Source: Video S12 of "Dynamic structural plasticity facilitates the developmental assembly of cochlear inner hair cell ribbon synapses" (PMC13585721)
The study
The authors culture organs of Corti from neonatal mice (P5-P7) for 1-2 days and use live 3D spinning-disk imaging to follow synaptic ribbon precursors in cochlear inner hair cells (IHCs) while their synapses are still developing.

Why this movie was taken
It is an example of one ribbon precursor followed over a long period, shown as raw fluorescence without rendered PSD surfaces (a companion video has them). Magenta: virally expressed RIBEYE fusion protein, marking ribbons and their precursors. Cyan: PSD95-HaloTag with a fluorescent ligand, marking postsynaptic densities (PSDs). Gray: most likely ChR2-YFP in the IHC membrane (Ai32-VC-KI-PSD line, probably with RIBEYE-tdTomato and ligand JF646); the exact line, fluorophores and age (probably P5 plus 2 days in vitro) are inferred. No drug treatment is mentioned. A white dot and line overlay mark the tracked precursor and its path. Single 3D view inside a bounding box; clock (h:min:s) from 0:00:00 to about 1:23:18; triple-color stacks took about 70-80 s each. Scale bar 4 µm.

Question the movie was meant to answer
How does the marked ribbon precursor behave over time, and where is it relative to the labeled PSDs?

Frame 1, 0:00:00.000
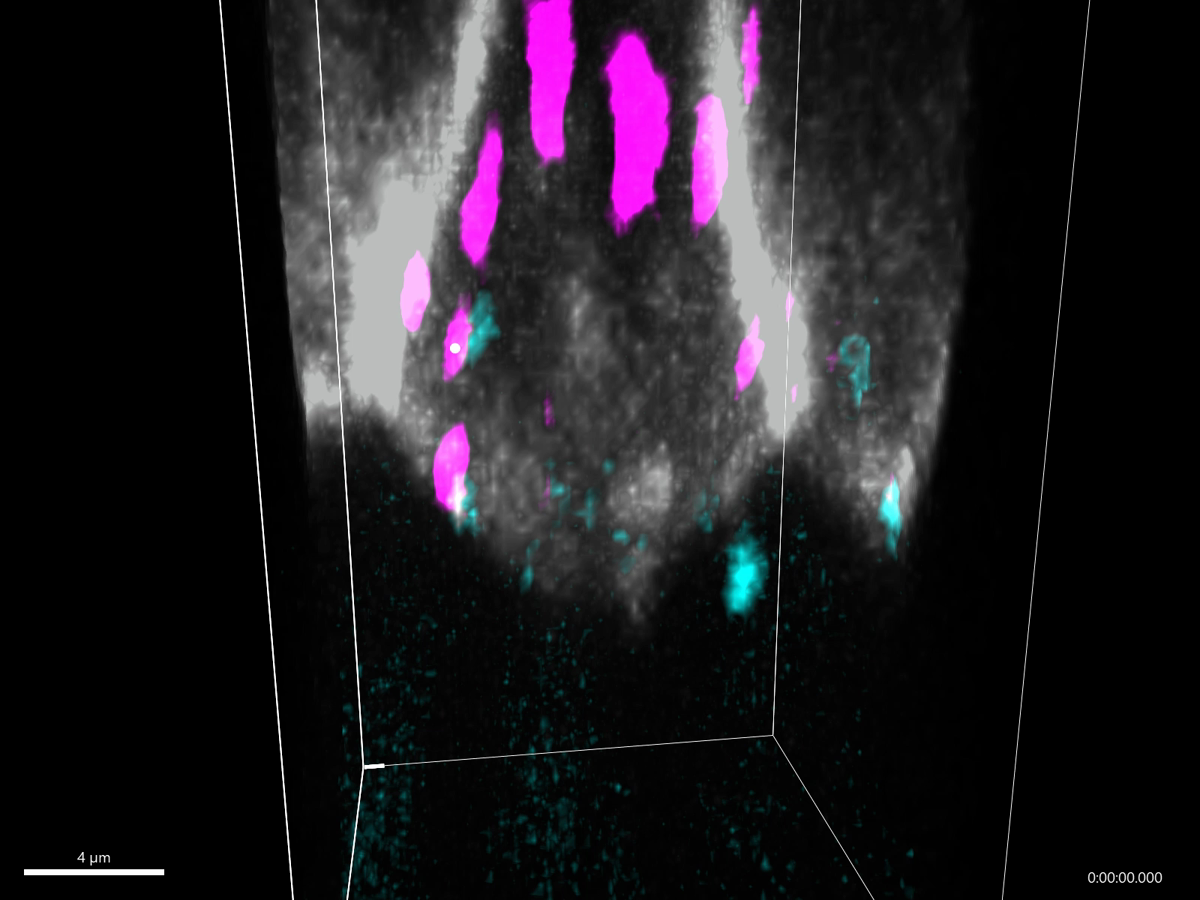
The basal half of an inner hair cell fills the view, outlined by membrane label that is brightest where it abuts its neighbours. This is the cell's output end. In mature IHCs, each ribbon, a RIBEYE-based scaffold, tethers vesicles at an active zone where Ca²⁺ influx drives glutamate release onto one spiral ganglion neuron bouton, whose receptors are anchored by a PSD95-containing density. During the first postnatal weeks, ribbons are still being assembled: other work indicates that small precursors travel through the cytoplasm, partly along microtubules, and fuse or anchor at the membrane, leaving fewer, larger ribbons. The film asks whether one precursor settles at a PSD, passes it, or leaves.

The cell appears to be mid-assembly. RIBEYE bodies range from tiny specks to large masses, many well above the base with no PSD95 beside them, while some PSD95 patches near the base lack an obvious ribbon. The marked precursor, of modest size, lies along the lateral flank directly beside a PSD95 patch, and a larger body below it also meets PSD95. These could be nascent synaptic pairs, but a single projected view cannot establish contact in depth or anchoring. Viral RIBEYE expression may enlarge the bodies, and axial blur probably exaggerates their length.

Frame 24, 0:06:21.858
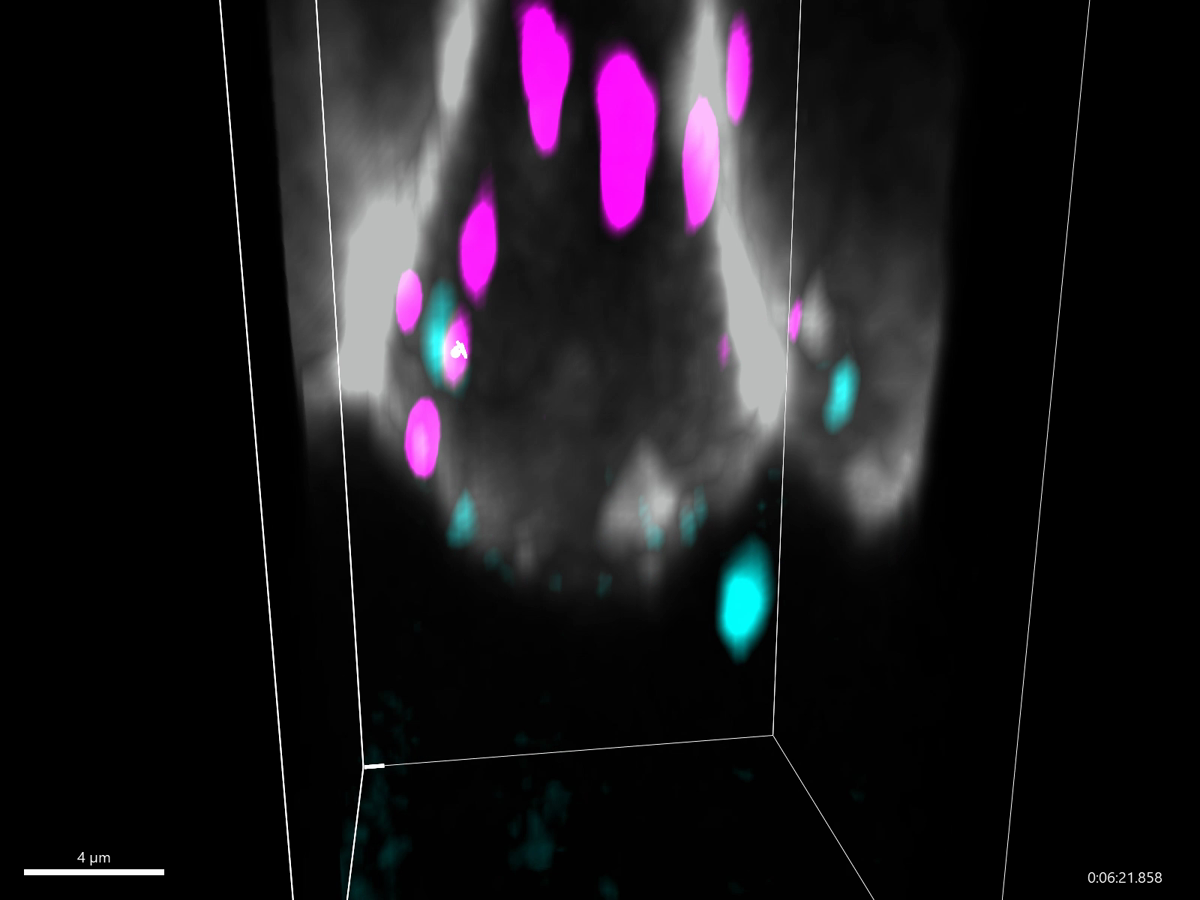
The marked precursor stays confined while its surroundings shift, as expected if it is tethered or caged near the membrane. Its path folds back within well under a micrometre, with no sustained run. The adjacent PSD95 patch moves more: it passes from the precursor's cell-interior side, through overlap, to its lateral side, about 1 µm in all. A postsynaptic density must lie outside the IHC, so this bouton probably abuts a wall in front of or behind the precursor and is itself shifting. The pair stay close but do not look rigidly coupled, though tissue movement or delay between channels could contribute.

The RIBEYE body below does the opposite, moving roughly 1 µm upward and laterally while its PSD95 patch remains near the base, which weakens my earlier suggestion of a nascent pair there. The body above descends toward the marked precursor, yet the two remain separate, so no fusion is evident. Such directed-looking shifts could reflect microtubule-based transport, which is unlabelled here.

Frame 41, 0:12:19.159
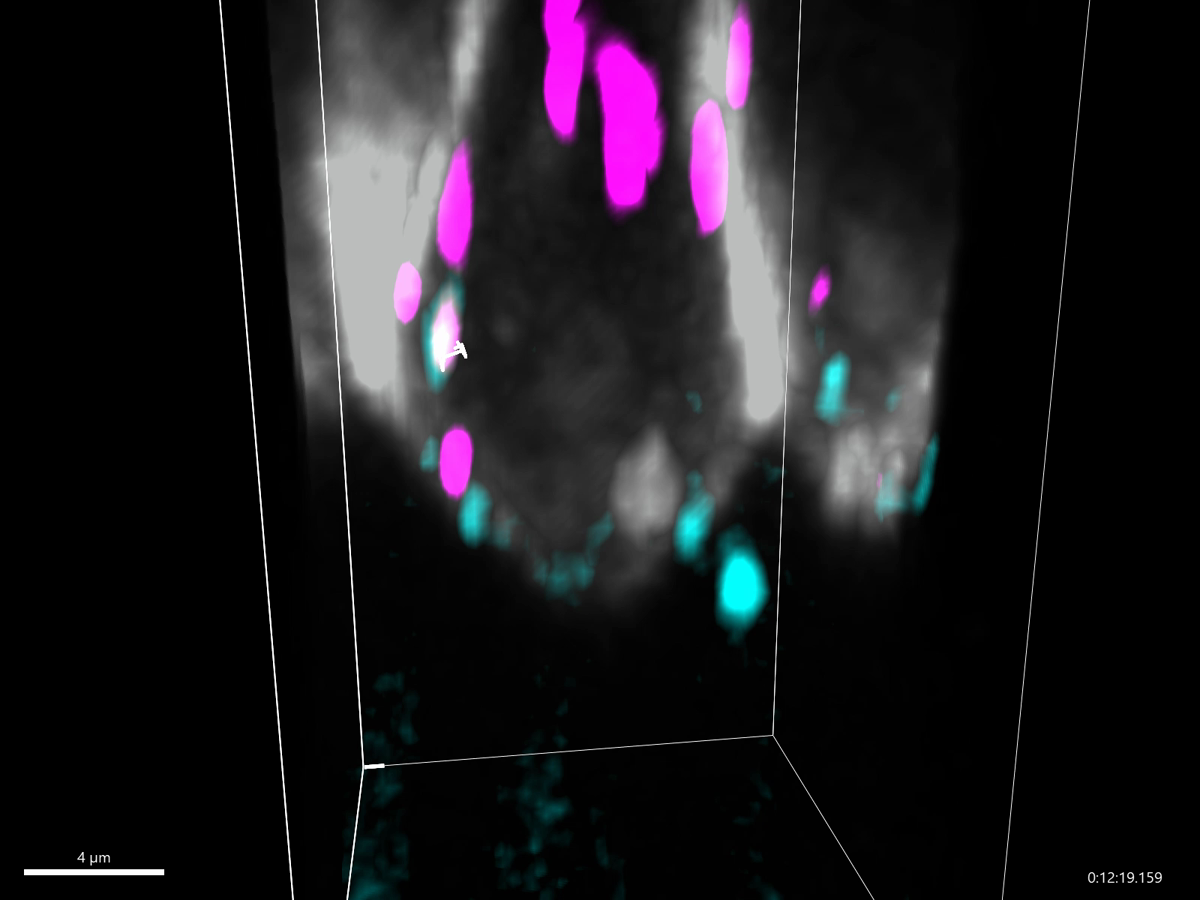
The marked precursor remains confined at the lateral flank, but it is not still. It first edges about 0.6 µm toward the cell edge, then in two successive stacks dips about 0.6 µm basally and springs back up by about 0.8 µm. The body below hardly changes height during that swing, so tissue drift alone cannot explain it; brief pulls against a loose tether are plausible. The adjacent PSD95 patch keeps changing sides, then overlaps the precursor almost completely by the end. This fits a precursor held near a postsynaptic contact by a loose or still-forming anchor, though overlap in projection does not prove attachment.

Its neighbours range further. The RIBEYE body above first comes down close to the precursor, then retreats about 2 µm toward the cell's upper flank without merging, so approach alone does not commit two precursors to fuse. The body below reverses its earlier excursion, returning more than 1 µm basally and inward to border a PSD95 patch. That reopens the possible pairing I had discounted. Opposite moves by neighbouring bodies cannot be simple tissue drift; they suggest local, reversible transport, perhaps along microtubules, combined with intermittent capture.

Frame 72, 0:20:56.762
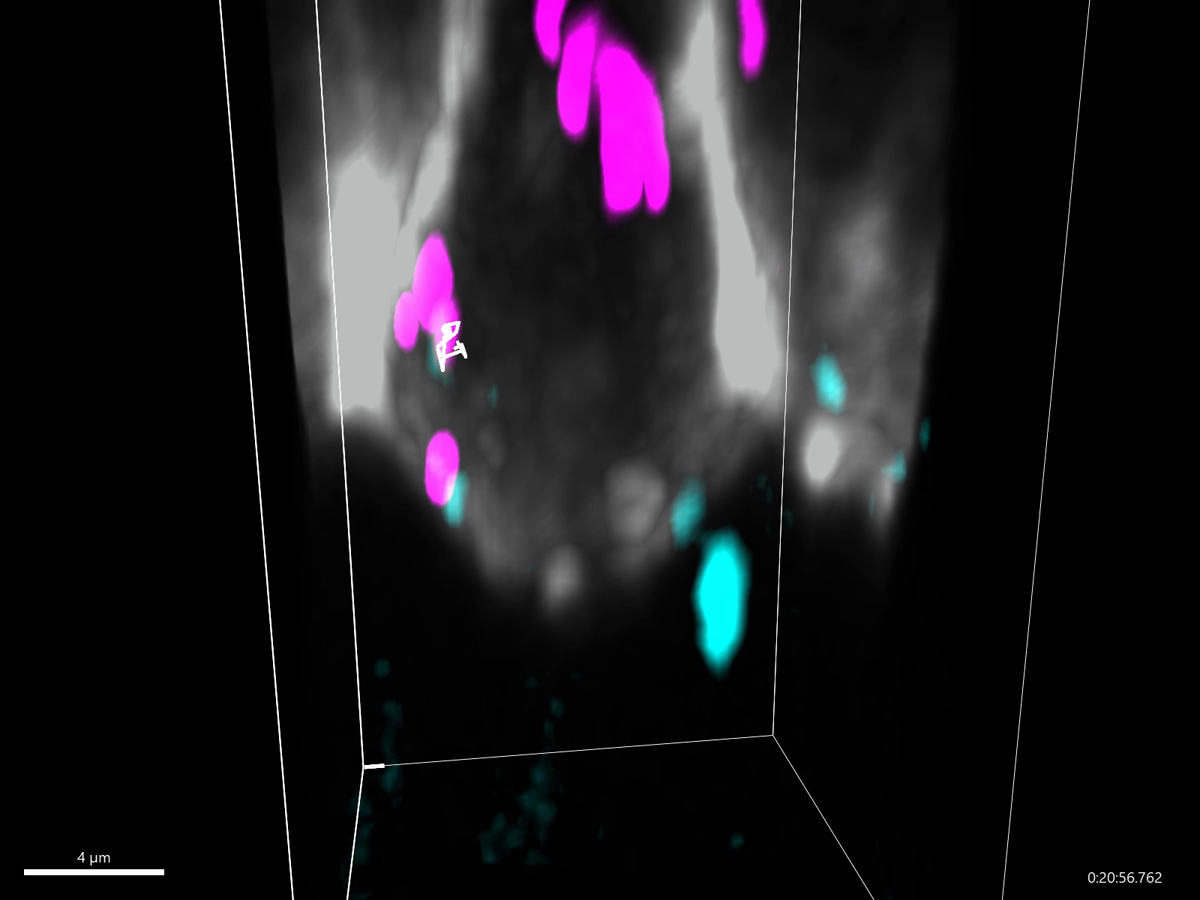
The marked precursor stays confined at the lateral flank but slips off its PSD95 patch. It overlaps the density early on, then moves up and inward by almost 0.9 µm around the middle of the interval before sliding back laterally, so little net displacement remains. PSD95 first lies below it, nearly vanishes when it is furthest inward, and ends as a faint patch just beneath it. This favours a loose tether over a fixed anchor. The dimming says little about the density itself, because PSD95 patches flicker across the base.

The RIBEYE body above creeps down about 2 µm over the interval and now meets the precursor, with the small lateral body also touching. These could be early fusion partners, but their outlines remain distinguishable and this pair has approached and parted before.

Across the cell, another body leaves the opposite wall a little past midway, and the large central mass then gains a side lobe about 1.5 µm inward. It probably clustered there, perhaps by microtubule transport, though overlap in depth could look the same. By contrast, the body below the precursor keeps bordering its PSD95 patch and now partly overlaps it, which strengthens that pairing.

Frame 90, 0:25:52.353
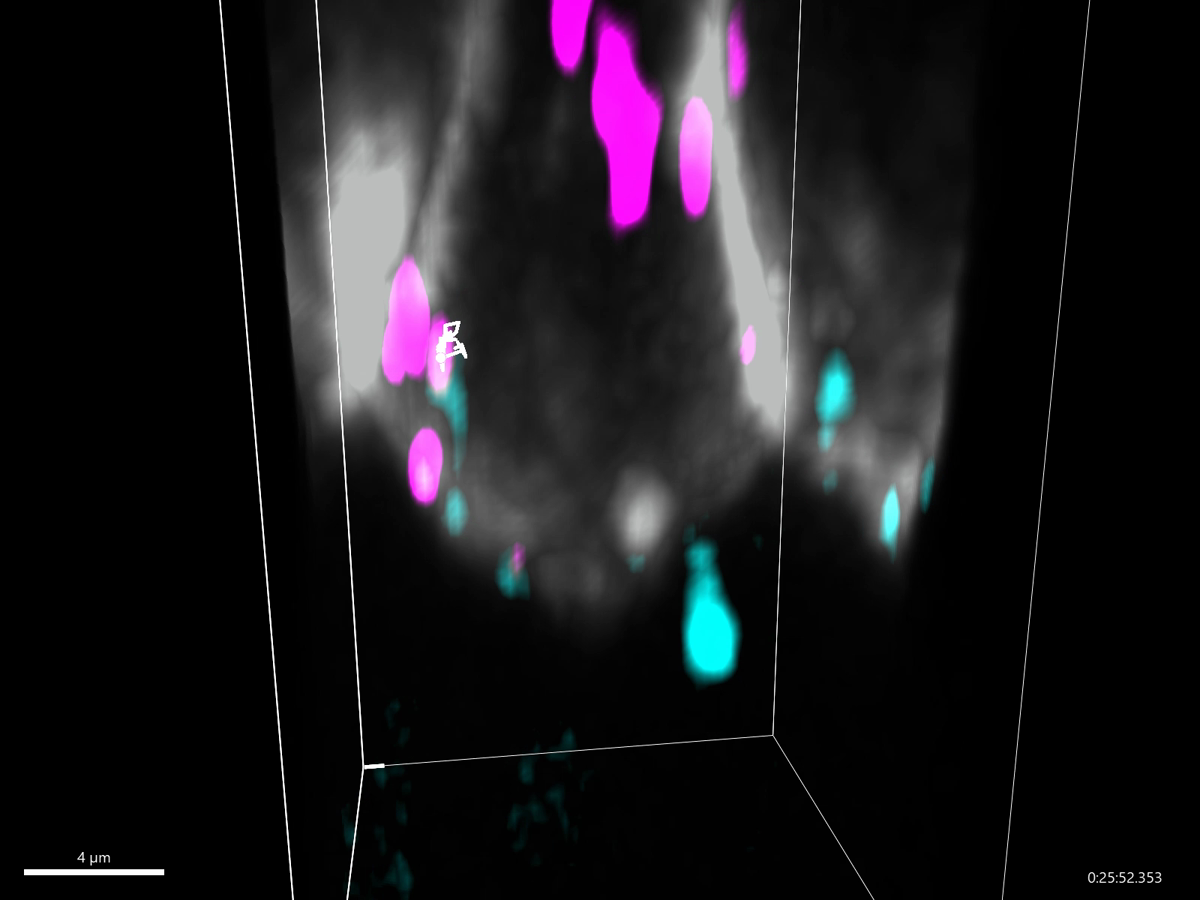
The marked precursor stays caught at the lateral flank, first staying within about 0.4 µm while its neighbours rearrange, then dropping about half a micrometre basally in the last stack. The RIBEYE body above pulls away from it laterally, then descends and joins outlines with the small lateral body. That makes these two better fusion candidates than the marked precursor, though one late contact is not proof. PSD95 becomes clearer directly beneath the precursor, stretching basally, and the precursor's final drop brings it onto that strand. This fits continued retention near a postsynaptic contact, without showing attachment.

Across the cell, the body I thought had clustered with the central mass appears back at the opposite wall, returns to the mass, then appears at the wall again. If this is one body, it moves about 1.5–2 µm within minutes, so that association was reversible; microtubule-based transport is plausible.

The body below alternately separates from and overlaps its PSD95 patch, ending slightly apart, which argues for loose coupling. A tiny RIBEYE speck newly visible at the base remains beside PSD95, possibly a nascent pairing.

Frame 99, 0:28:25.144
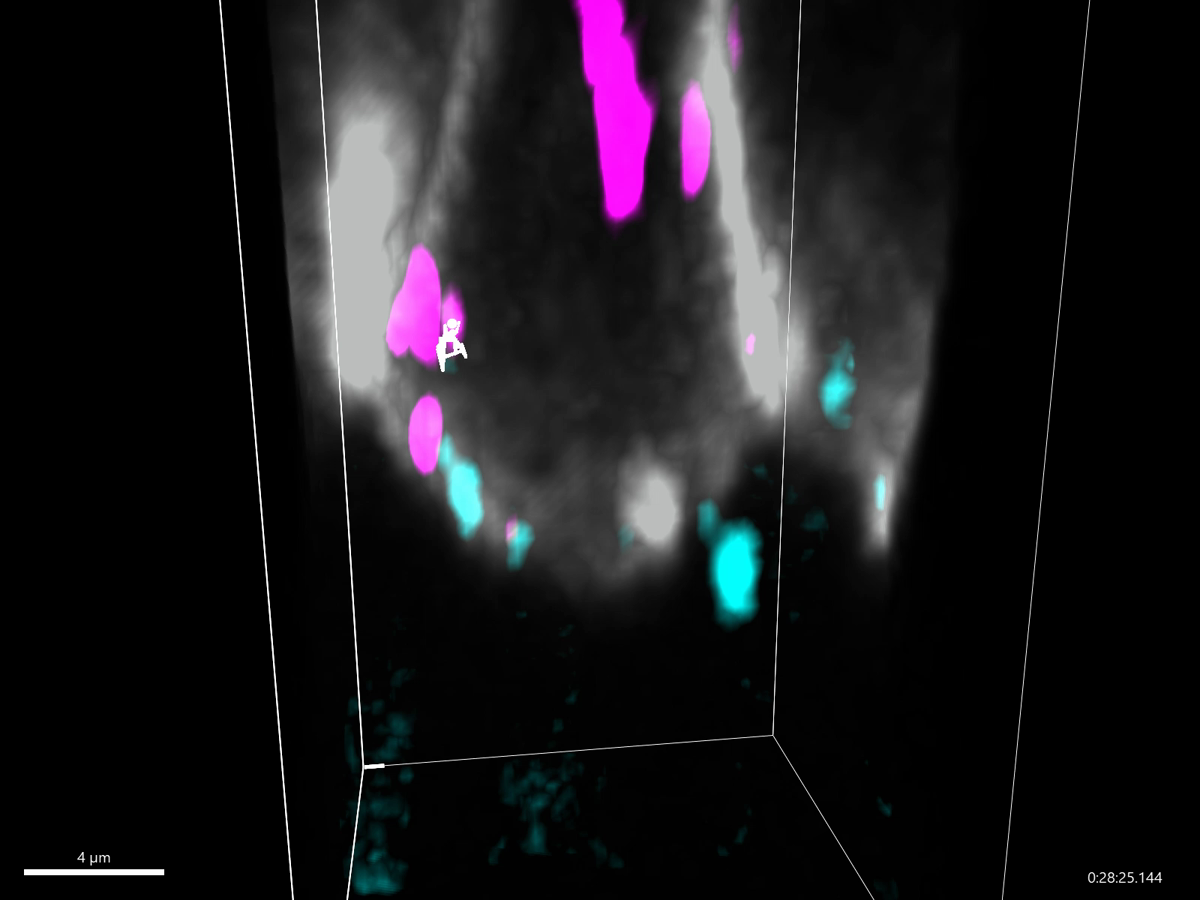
The marked precursor stays caged at the lateral flank. It first slips inward by less than half a micrometre, then moves about 0.8 µm upward, within the territory it has already explored. The RIBEYE body below and the basal speck rise by a similar amount, so much of this step is probably local cell or tissue movement rather than motor-driven transport. The PSD95 strand beneath the precursor shrinks to a trace, weakening the case for stable pairing.

By contrast, the PSD95 patch by the body below brightens and again borders it, and the basal speck rises with its own patch while changing sides. Both fit loosely coupled nascent pairs, though PSD95 signal flickers.

The two bodies lateral to the precursor still share an outline, with only a notch between them, which modestly supports fusion. Higher up, the central mass meets the body above it, probably clustering or overlapping in depth. The precursor remains distinct.

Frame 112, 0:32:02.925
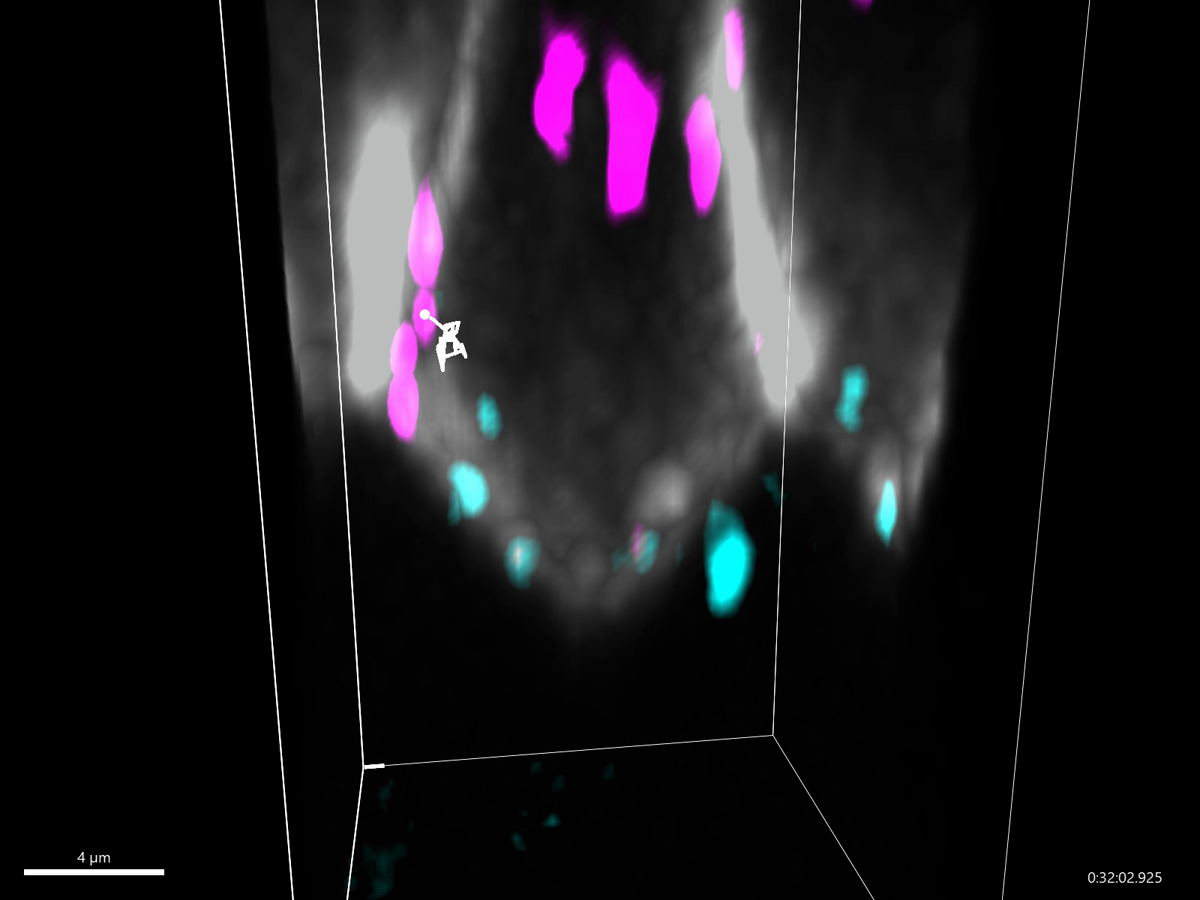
The marked precursor makes a short real excursion: after sitting still at first, it steps about 0.8 µm laterally and upward over the last two minutes, ending tight against the flank. The neighbouring membrane does not move outward with it, so tissue drift is unlikely; a brief motor-driven pull or release from a loose tether is plausible. The faint PSD95 strand on its inner side first becomes clearer, then is reduced to a trace as the precursor moves off, so no stable pairing is evident.

The fusion I favoured did not happen. The two lateral bodies come apart, and the smaller one now touches the body below while the precursor lies beneath the upper one, so partners exchange without merging. The central mass likewise separates from its neighbour.

The body below rises about 1 µm away from its PSD95 patch, again undoing that pairing. At the base, the tiny speck now overlaps its density, and a second speck persists beside another, possibly small precursors captured near synaptic contacts.

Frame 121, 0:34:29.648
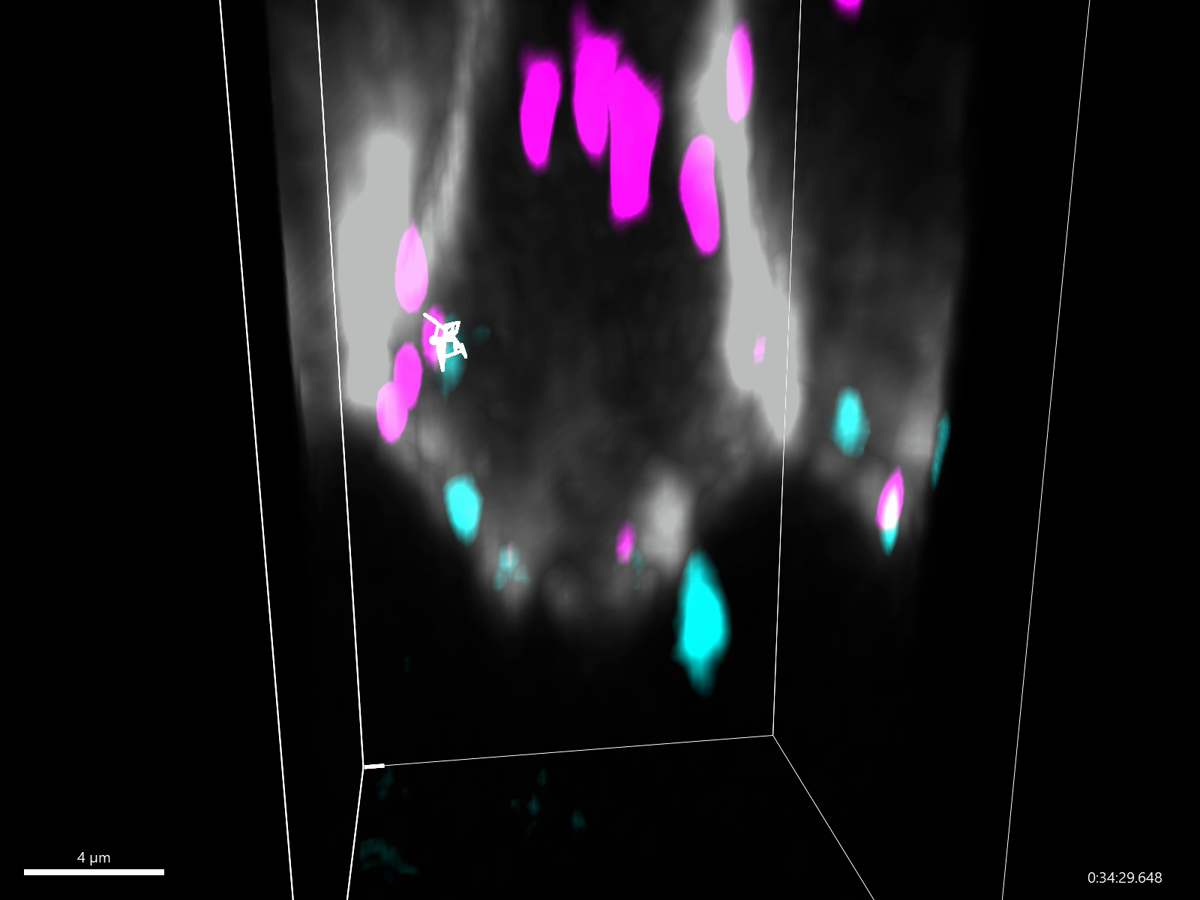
The marked precursor's excursion was reversible. It comes off the flank, returning about 0.7 µm basally and inward into the territory it already explored. Much of the basal component is probably tissue movement, since the cell's membrane and PSD95 patches also sink, but the inward step opposes the outward shift of the RIBEYE body above. That fits a loose tether or cage, with brief pulls probably superimposed. PSD95 reappears along the precursor's inner, basal side only after it has returned, renewing the association without proving attachment.

The two bodies below it overlap more closely, then show distinct outlines again: contact without fusion. Higher up, a third large body appears between the other two. One may have split, as reported for ribbon precursors elsewhere, but arrival from above or separation from overlap in depth is equally possible.

At the base, one speck brightens while its PSD95 nearly fades, weakening that pairing. A RIBEYE body now overlaps a PSD95 patch beside the neighbouring cell, a possible new pairing.

